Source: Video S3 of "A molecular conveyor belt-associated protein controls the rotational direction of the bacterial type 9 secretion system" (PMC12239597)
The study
The authors work on gliding in the bacterium Flavobacterium johnsoniae. They ask how GldJ, a protein associated with the cell-surface conveyor belt, and GldK, a ring protein of the rotary type 9 secretion system, affect motor rotation and cell movement, using mutants, cell tracking, tethered cells and simulations.

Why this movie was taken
It is part of the single-cell motility comparison on a glass surface. All cells lack the last eight amino acids of GldJ (GldJ ΔC8) and also carry one GldK point mutation: R73S, M77L or N307S. Cells in a tunnel slide are imaged by phase contrast, with no fluorescent marker; cells appear dark on grey. The strain is printed at top right: R73S in the first frame, N307S in the last. The strains seem to be shown as successive clips of different fields. Recorded at 15 frames per second. The printed clock reads 0 s in the first frame and 26 s in the last; it may restart for each strain (unsure). Scale bar 5 µm.

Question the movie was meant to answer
Do cells of each strain move over the glass, and if so, how far, how fast and with what changes of direction?

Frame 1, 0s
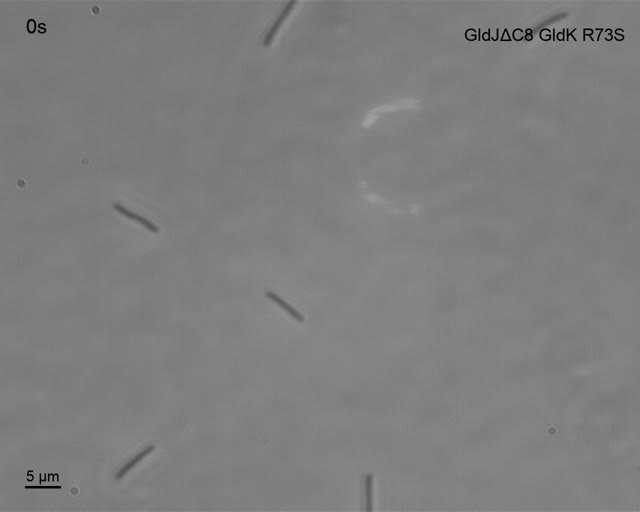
These are *Flavobacterium johnsoniae* cells, rods that glide over surfaces without flagella or pili. In work on this species, proton flow through GldL and GldM turns the rotary core of the type 9 secretion system, which is thought to drive a conveyor belt, with GldJ associated, along a looping track beneath the outer membrane. The belt carries the adhesin SprB; where SprB grips the glass, its movement along the cell pushes the body the other way. GldK forms a periplasmic ring with GldN around this machinery, so it is well placed to link motor and belt. Earlier studies found that trimming GldJ's C-terminus can stop gliding while secretion continues. The clip asks whether changing GldK residue 73 from arginine to serine lets cells with trimmed GldJ travel, and with what speed and reversals.

At time zero, six well-separated rods are in view, two cut by the field edge. The complete, unobscured ones are about 6–7 µm long and straight or slightly bent. Most are sharp along their visible length, so they probably lie flat near the glass, where adhesins could engage. Their spacing means neighbours should not obstruct or push them at first. One frame cannot show whether they are gliding, merely attached or drifting; sustained travel along the long axis would point to gliding.

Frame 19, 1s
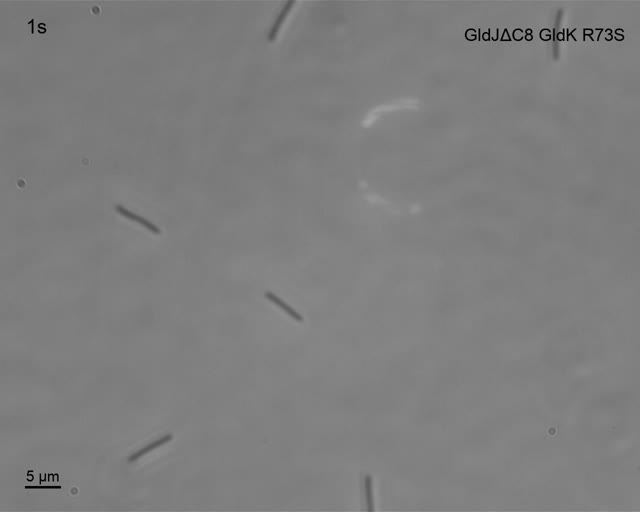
At least one cell with trimmed GldJ and GldK R73S is now probably gliding. The complete rod nearest the scale bar advances about 3 µm along its long axis in little over a second, speeding up after a slow start and veering about 10°. That is within the range for wild-type cells on glass, which average 1.7 µm/s (PMC8986121). Flow would carry the cells together, but their movements differ, so adhesin-driven propulsion is likelier.

The rod partly behind the strain label stays put for about half a second, then pivots roughly 60° around its outer pole, with a fast initial swing. Probably that pole is held to the glass while belt-driven adhesins, or a sudden release elsewhere, swing the free end.

The cell cut by the lower edge slips nearly 1 µm out of view and mostly returns, and the middle rod slips about 0.7 µm along its axis and comes back: two possible brief reversals. The middle rod's neighbour barely moves, so it is attached but not travelling. R73S appears compatible with propulsion, though this clip has no GldK-unaltered control.

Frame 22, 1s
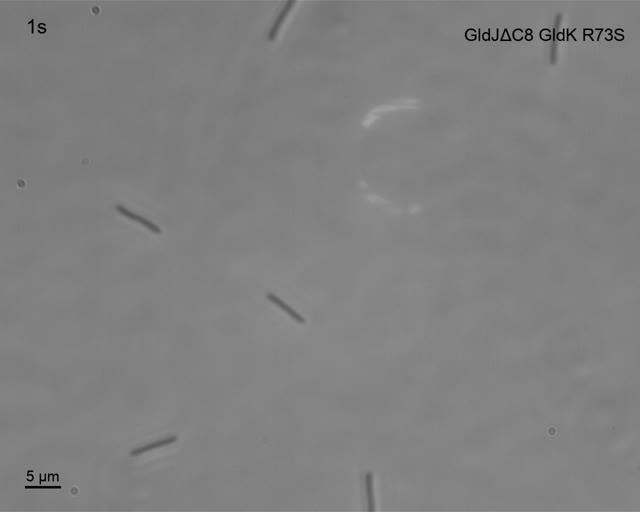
The cell with trimmed GldJ and GldK R73S nearest the scale bar keeps moving and tilts as it goes. Its centre shifts about 0.6 µm while the body rotates roughly 10°, the rear pole swinging about 1 µm sideways and the front pole advancing slightly less. The front half may be the better gripped, with adhesins there pulling while the tail swings around, though a tilt this brief could also be a wobble of a loosely held rear end.

The rod behind the strain label slides about 0.7 µm lengthwise, with both poles moving inward. The outer pole that served as its pivot has thus let go, and propulsion has probably replaced pivoting. The lower-edge cell comes back into view by another 0.5 µm, and the middle rod, having recovered from its slip, slides on about 0.3 µm along its axis. Its neighbour stays put. These different headings within a fraction of a second argue against flow and suggest that several R73S cells have a working motor-to-belt drive.

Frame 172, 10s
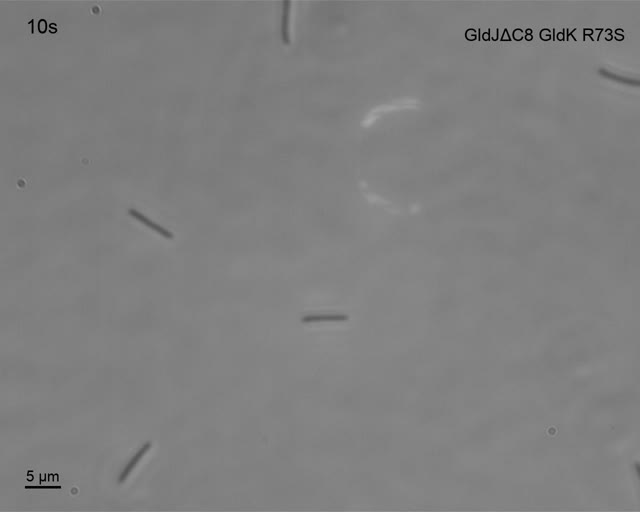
The R73S cells are now clearly gliding, but with uneven thrust and changes of direction. The cell nearest the scale bar gives the strongest sign: it runs on about 2 µm, swings some 30° by 2–3 s, then reverses and travels about 5.5 µm back along its axis by 5 s, close to 2 µm/s, before largely stalling and slowly pivoting. In the stall its belt may be pulling on opposing contacts.

The middle rod covers nearly 6 µm in about nine seconds while turning roughly 40°, but in steps: slides of up to 1.5 µm in a second, with pauses between. Its neighbour creeps 2 µm and straightens. Averages of about 0.6 and 0.2 µm/s, below the wild-type mean, probably mean that productive adhesin contacts come and go.

The cell at the upper edge enters by about 3 µm, then withdraws by as much, and the lower-edge cell leaves by 8 s. Such reversals probably reflect a change in which adhesins grip, since bound SprB moving in opposite directions along the looping track would push the body opposite ways. The former label-side cell glides to the field edge, its curved body following its leading pole, fastest after 8 s, and begins to cross it.

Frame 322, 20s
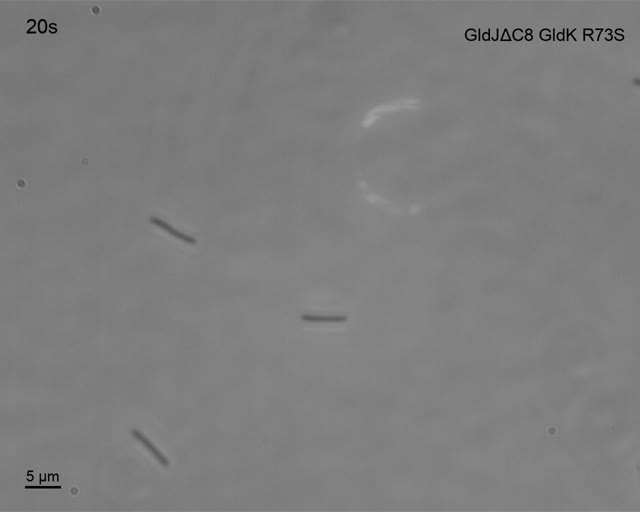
The R73S cells still have a strong drive, but reversals and pivots waste much of it. The clearest case is the cell near the scale bar. It ends its stall after 12 s, sliding some 3 µm lengthwise, then hovers. At 19 s one of its poles becomes nearly fixed and the rest of the cell sweeps counterclockwise around it through well over 200° in under a second, the free end moving so fast that it smears. The cell then slides about 1.5 µm along its new heading. That is nearly one turn per second, far beyond what Brownian rotation could give a 7 µm rod held at its end, and it resembles the spinning of cells tethered by their adhesins. Probably one polar cluster of adhesins holds the glass while the motor keeps driving it.

The middle rod advances about 2 µm by 15 s, jumps back roughly 3 µm between 17 and 18 s, then moves forward about 1 µm, finishing almost where it began. So fast a reversal makes weak drive an unlikely cause of its earlier pauses; contacts pulling in opposition, one then letting go, fit better.

Its neighbour keeps one heading, covering about 3 µm in uneven spurts, probably as adhesins engage and release. The upper-edge cell leaves, and the former label-side cell has nearly left.

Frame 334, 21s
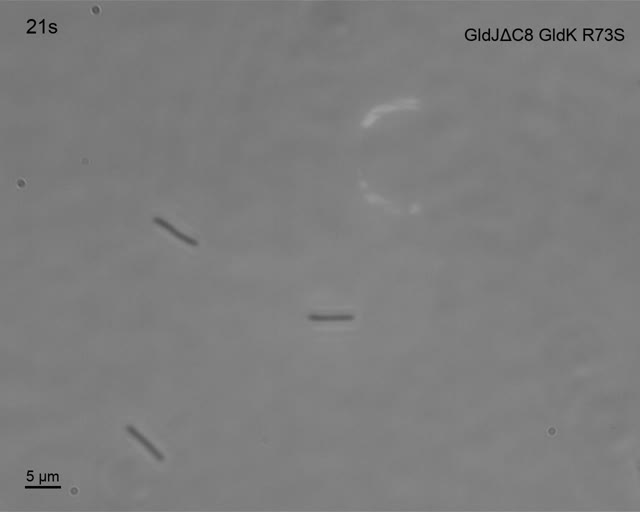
The three remaining GldK R73S cells are all moving at once, each along its own long axis, so the drive is still working in every cell left in view. The middle rod slides about 1 µm without turning, slowly at first and then faster in the second half, as if a holding contact let go or newly gripped adhesins took over the load. The cell near the scale bar covers almost as much, on a largely opposite heading, and scarcely rotates. Its pulling contacts are therefore probably better aligned along the body than during its recent swing.

The middle rod's neighbour creeps only about 0.4 µm, with a slight tilt, fitting its earlier uneven progress. The opposed headings again argue against bulk flow. The cell at the field edge has now gone completely. This interval is too short to show whether these clean slides will outlast the frequent reversals.

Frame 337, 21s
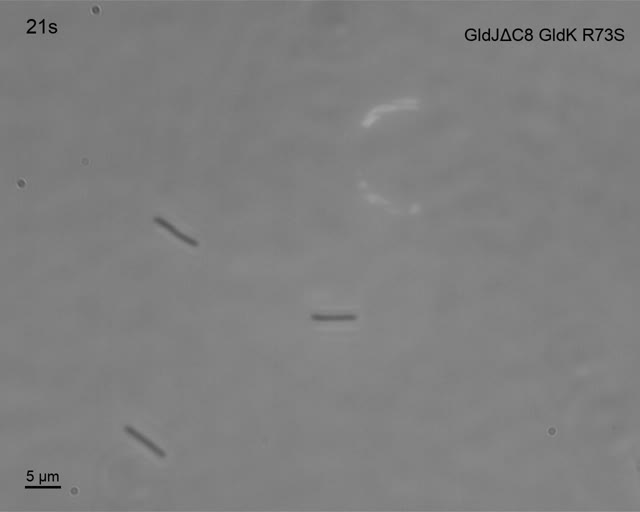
The R73S cell near the scale bar pauses in its lengthwise slide and tilts. Its body rotates roughly 7° while its centre moves only about 0.2 µm. The pole nearer the middle of the field swings about 0.6 µm and the other pole about half as far, so the turning point lies within the body, toward the less mobile pole. Adhesins there may hold the glass while others pull the freer end sideways, but Brownian rocking of a loosely held rod could give a tilt this small in a fifth of a second. The rod keeps its length and sharpness, which fits a swing along the glass rather than a pole lifting off.

The middle rod slides another 0.4 µm or so along its axis without turning, so its pull is still aligned with the body. Its neighbour pauses, with no clear displacement, as its stop-and-go progress would predict. Three cells doing three different things at once fits each cell's own changing contacts setting its motion.

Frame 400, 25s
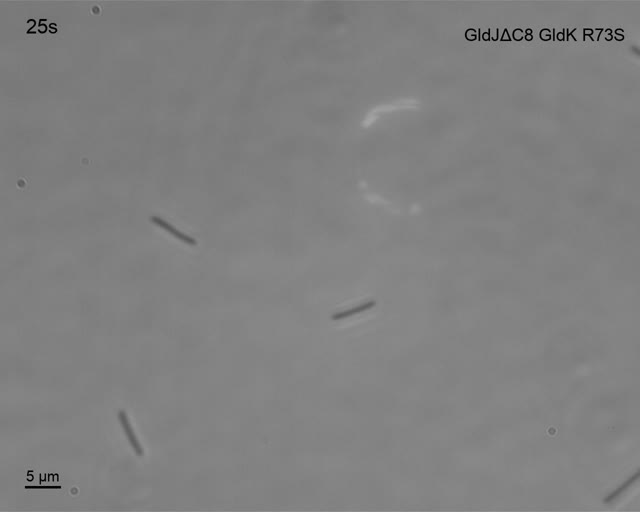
The R73S cells keep showing bursts of propulsion separated by stalls and reversals. The middle rod glides about 3 µm, leading pole first, while its body swings roughly 20°. It travels fastest around 23 s, at about 2 µm/s, then almost stops after 24 s, so the aligned pull seen earlier has given way to a steered slide and then probably a held or balanced set of contacts.

The cell near the scale bar swings about 30° in under a second, then shuttles along its axis: about 2 µm one way by 23 s, 1.5 µm back by 24 s, then a similar distance forward again. Two reversals in a few seconds while the rod keeps pointing much the same way fit adhesins on oppositely moving parts of the track taking turns to grip. Its neighbour, which had kept one direction until now, stops and slips back about 0.7 µm, so even the slowest cell can reverse.

Late in the interval, one cell quickly swings and slides in at the lower corner of the field, while another just reaches in beyond the label. Neither can be matched to the cell that left.

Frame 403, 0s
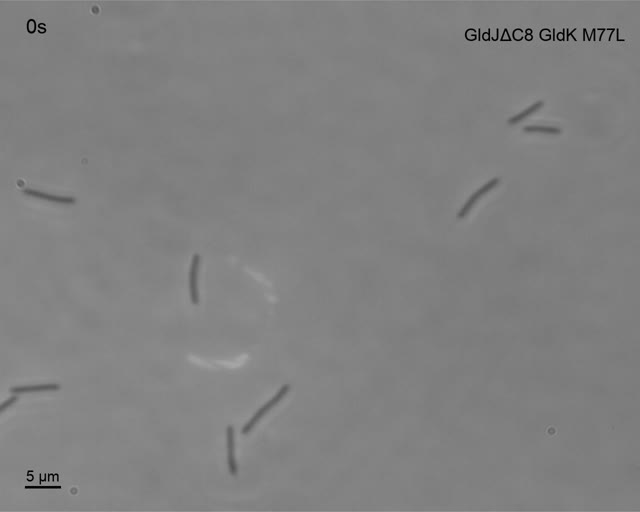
The strain has changed, and the clock restarts: these cells carry GldK M77L with the same trimmed GldJ, so no movement links them to the R73S cells. M77L swaps one hydrophobic side chain for another, whereas R73S removes a positive charge. The two residues lie only four apart, so both changes may adjust the same part of the GldK ring, perhaps where it meets the belt machinery, though the movie cannot show this.

Nine rods are in view, mostly sharp and lying flat, so they could engage adhesins. Complete cells measure about 5–9 µm. The longest, in the pair nearest the lower edge, and the rod below the upper pair are both kinked near mid-length and may be approaching division. The central-left and far-left rods are gently bent, so a change in their curvature could reveal rolling. Three pairs lie nearly end to end or side by side, so neighbours could affect early movement. Gliding cannot be judged yet.

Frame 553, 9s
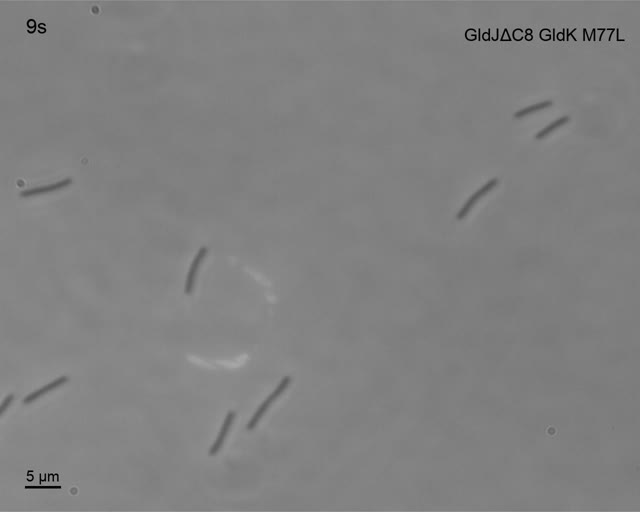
The GldK M77L cells are mostly rocking and shuttling in place, and only one or two show what looks like active gliding. The rod just inside the lower-left edge is the clearest: it advances about 4 µm along its axis by 3 s, roughly 1.4 µm/s, then gives back nearly 3 µm by 9 s, largely in two backward steps. Its neighbour does not share this run, so flow is unlikely and a belt-driven slide with a reversal fits.

The shorter rod of the bottom pair slips past its partner's pole and back, lies end to end with it at 4–5 s, slides past again by over 2 µm by 8 s, then swings about 30°. Both upper-pair rods turn while wandering 1–2 µm. The rod below them stays put, firmly held.

The two bent rods, central-left and far-left, each mirror their curvature twice, at about 2–3 s and again at 8–9 s, while the central one rocks some 20° either way. They probably roll about their long axes. In wild type, gliding cells roll because the track is helical (PMC9870892), but these rods roll without travelling, and unheld rods this size could also rock and roll that much by Brownian motion. The rolls therefore do not prove drive.

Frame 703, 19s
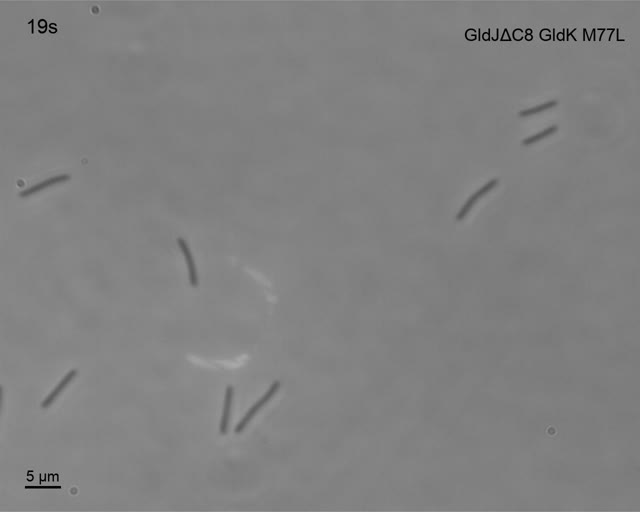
The M77L cells still mostly wobble where they are, but one now makes a run that is hard to credit to drift. The shorter rod of the bottom pair slides about 4 µm alongside its partner between 14 and 17 s, near 1.4 µm/s, then returns about 2.5 µm by 19 s. The longer partner shifts under 2 µm overall, so belt-driven propulsion with a reversal is likely.

The rod just inside the lower-left edge swings while shuttling 1–2 µm along its axis, and the rod below the upper pair stays put. At 16 s the lower rod of that pair swings up so that its end overlaps its partner's pole; at 17 s it shrinks to a dark, blurred spot, then lies flat again by 18 s. It probably tipped nearly upright, with little adhesion along its length, perhaps after catching on its neighbour.

The central rod mirrors its curvature again at 13–14 s, pausing nearly straight for about a second, and the far-left rod does so at 16 s, neither leaving its place. They probably rolled about their long axes. Adhesins on a helical track could turn a cell this way, but so could Brownian rotation of a loosely held one.

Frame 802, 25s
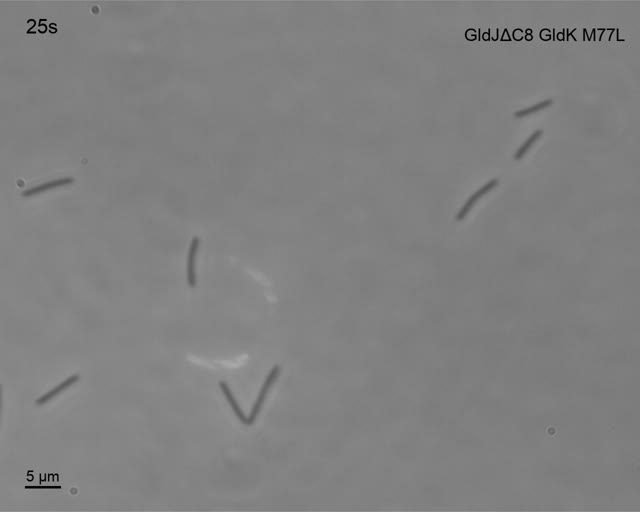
The M77L cells keep a few short, reversing pulls but gain little ground. The shorter rod of the bottom pair slides about 3 µm along its axis by 21 s, near 1.5 µm/s, then comes back about 2 µm by 24 s while swinging some 40° overall. Its pole now meets its partner's, so contact may steer both; the partner shifts about 2 µm and turns roughly 15°. The lower-left rod creeps forward about 1.5 µm, then backs up about 2 µm between 24 and 25 s. The rod below the upper pair never moves, which argues against flow, and such quick lengthwise steps fit intermittent belt drive.

The central rod holds its bend until 23 s, then within a second mirrors it and tips about 30° with little net travel: probably another roll about its long axis, abrupt as if a contact slipped. The lower upper-pair rod drifts about 2 µm and turns 20°, too irregularly to credit to drive. M77L probably allows propulsion, but these cells seem poorly or inconsistently gripped.

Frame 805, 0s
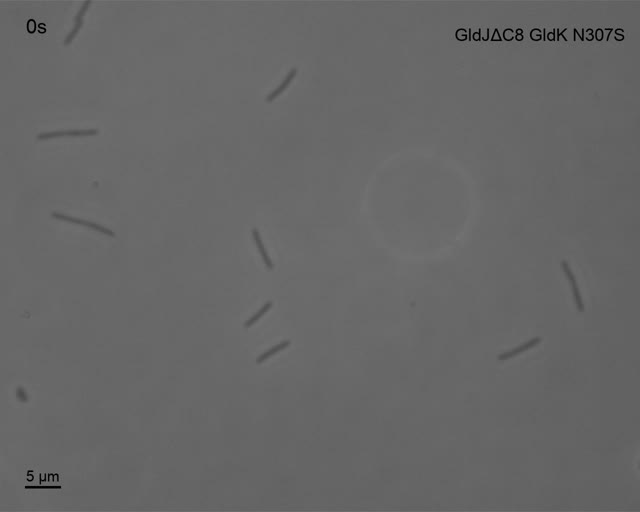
The strain changes again and the clock restarts, so nothing links these cells to the M77L cells. They combine trimmed GldJ with GldK N307S, which swaps the amide side chain of asparagine for serine's smaller hydroxyl. Residue 307 lies some 230 positions from 73 and 77 in the chain. If these cells also travel, changes in separate stretches of GldK can accompany movement, although folding might bring them together in the ring.

About ten cells are in view, and most lie flat, so their adhesins could reach the glass. Complete flat rods measure roughly 5–9 µm. The rod cut by the upper edge has a sideways step along its length: probably two daughters still joined after division, or two cells overlapping. The short, dark, blurred body near the lower-left edge is probably a cell tipped toward upright, with little of its surface engaged. Gliding cannot be judged from this starting point.

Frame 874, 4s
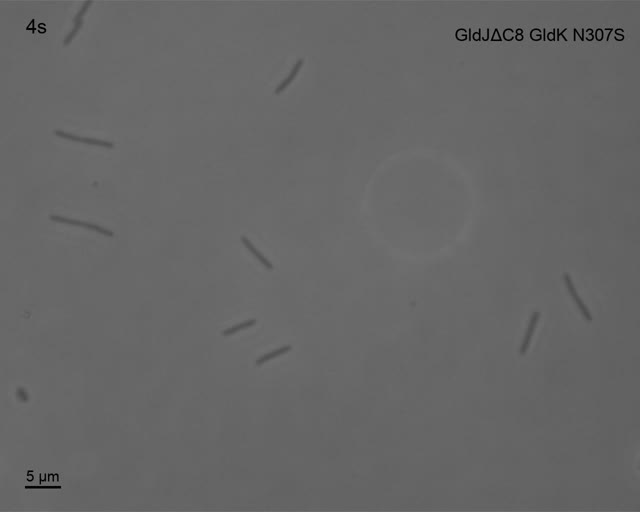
At least three cells combining trimmed GldJ with GldK N307S are probably gliding, and reversals are already limiting their progress. The upper-left rod advances about 3 µm along its axis within roughly 2 s, fastest near 2 µm/s, then stalls and slips back slightly while turning. The rod left of the ring and near the upper edge backs up about 2 µm, then reverses after 3 s and runs over 3 µm forward. The far-right rod makes a similar reversal on a different heading. The long rod on the left and the lowest central rod barely shift, which argues against flow and fits belt-driven thrust.

The rod beside the far-right cell creeps, then swings about 45°. Its outer half smears as it passes while the lower pole stays nearly fixed, so that pole is probably gripped and the other end free or briefly lifted. One swing does not prove drive.

The stepped body at the upper edge and the tipped cell stay put, probably held.

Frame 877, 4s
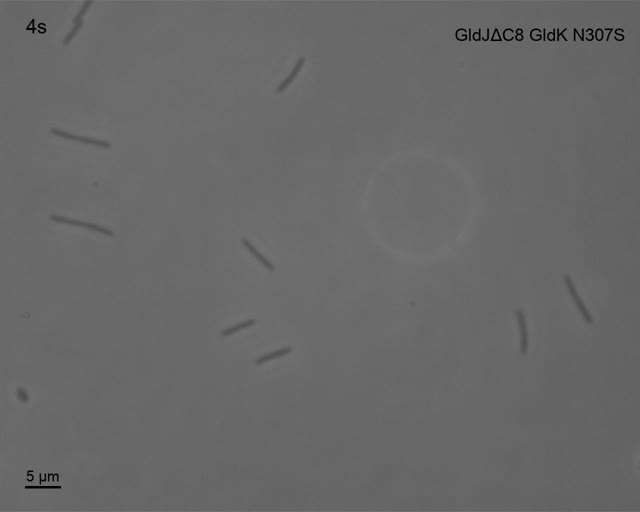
The N307S rod beside the far-right cell is still turning about a held pole, so its grip on the glass is probably strongest at that end. In about a fifth of a second its upper pole sweeps roughly 2.5 µm and the body turns about 25°, while its lower pole shifts only a few tenths of a micrometre. The lower pole was the fixed one in the previous swing too, and both swings run counterclockwise, which strengthens the case for a lasting contact there. A rod this long, pivoting at its end, should diffuse through only several degrees in that time, so belt-driven adhesins probably push it, though a sudden release or a brief lift-off remains possible. Its faint new bend may be natural curvature exposed by a small roll.

The upper-left rod slides about 0.5 µm backward along its axis without much turning. The far-right, upper and central rods move about 0.3 µm lengthwise on differing headings, too little to judge as gliding. The long left rod, lowest central rod and tipped cell stay put.

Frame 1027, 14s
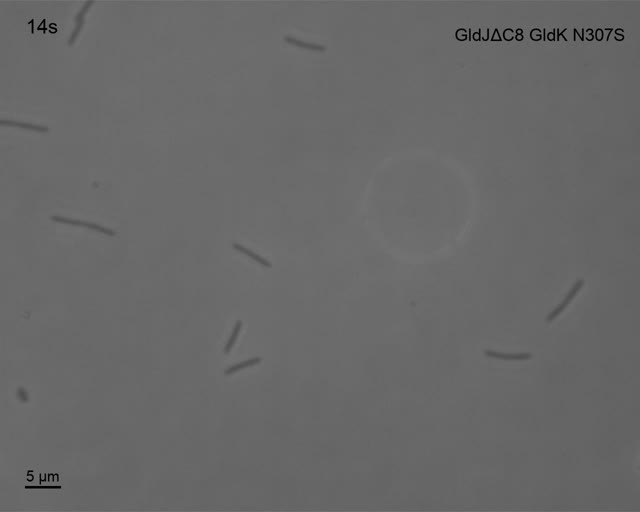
The N307S cells still turn and reverse, but two now make real headway. The upper-left rod has reversed its first run and now covers nearly 9 µm the other way along its axis, interrupted by backward slips of over 1 µm at 6–8 s and again at 12–13 s. It moves fastest between 8 and 10 s, over 2 µm/s, and starts to leave the field. The lowest central rod, stationary until now, slides about 4.5 µm with its heading unchanged, mostly between 11 and 13 s. Such sustained lengthwise travel favours belt-driven gliding over diffusion.

Turning dominates elsewhere, in both senses. The far-right rod swings about 90° counterclockwise in little over a second, while the upper rod reverses, stalls, then swings some 60° clockwise at the end, probably as grip shifts between regions of the body. The rod beside the far-right cell swings repeatedly, ending with about 150° clockwise, while its lower pole wanders nearly 5 µm, so the lasting contact I proposed there has not held.

The long left rod and tipped cell stay put, again arguing against flow.

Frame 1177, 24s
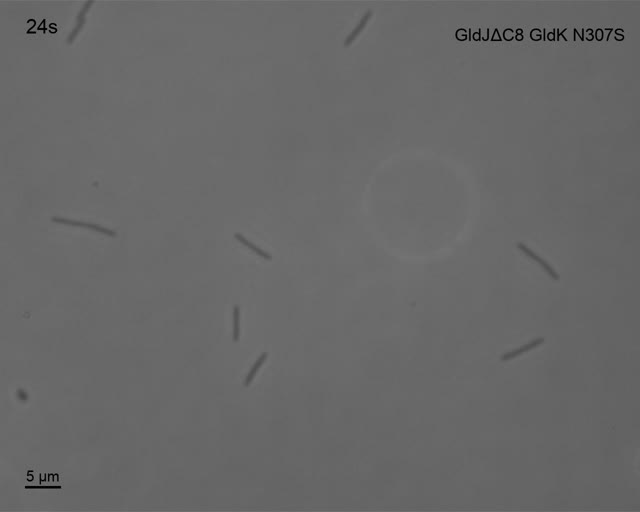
Several N307S cells now combine steering with real travel, so the drive works but thrust and grip keep shifting. The far-right rod turns about 60° by 18 s, then advances some 4 µm, mostly lengthwise. The upper rod moves in stops and small slips, swings 70° overall and ends about 8 µm away, its last 3 µm at nearly 2 µm/s. The upper-left rod glides out of view at over 1.5 µm/s. The central rod instead shuttles 2–4 µm along its axis, as opposing contacts taking turns to pull would produce.

The rod beside the far-right cell turns about 100° counterclockwise by 23 s, then about 70° back within 2 s, while its centre shifts only about 2 µm. It probably pivots on mid-body contacts, and that last swing is hard to credit to diffusion.

Five cells turn counterclockwise overall in this interval, but this rod and the upper one turned clockwise just before, so these swings show no consistent handedness and probably depend on where each cell happens to grip. The long left rod stays put.

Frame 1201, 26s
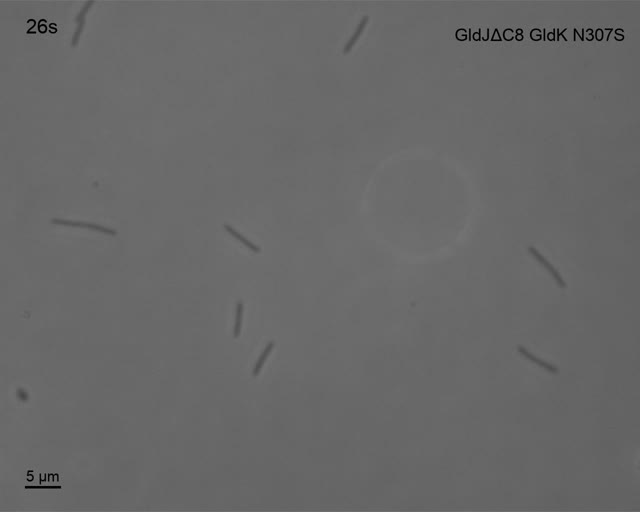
Cells combining trimmed GldJ with GldK N307S end the clip still driven. Of the two rods at the right side, the upper slides nearly 2 µm along its axis, most of it within the first second, then stalls and tilts slightly. The rod near the centre, almost parallel to it, slides about 2 µm the opposite way. The lowest central rod also advances nearly 2 µm, on a third heading, and the upper rod stops its run and backs up about 1.5 µm. Opposite travel by similarly oriented cells is hard to explain by flow and fits belt-driven adhesins.

The lower right-hand rod slides roughly 2.5 µm and, in the last second, swings about 60° clockwise, half of that within about 0.4 s as one pole sweeps some 3 µm while the other moves about 1 µm. Grip probably shifted toward the slower pole, or a contact elsewhere let go.

The long left rod and tipped cell stay put. N307S is compatible with gliding, but without a trimmed-GldJ-only clip, this movie cannot show that it restores it.

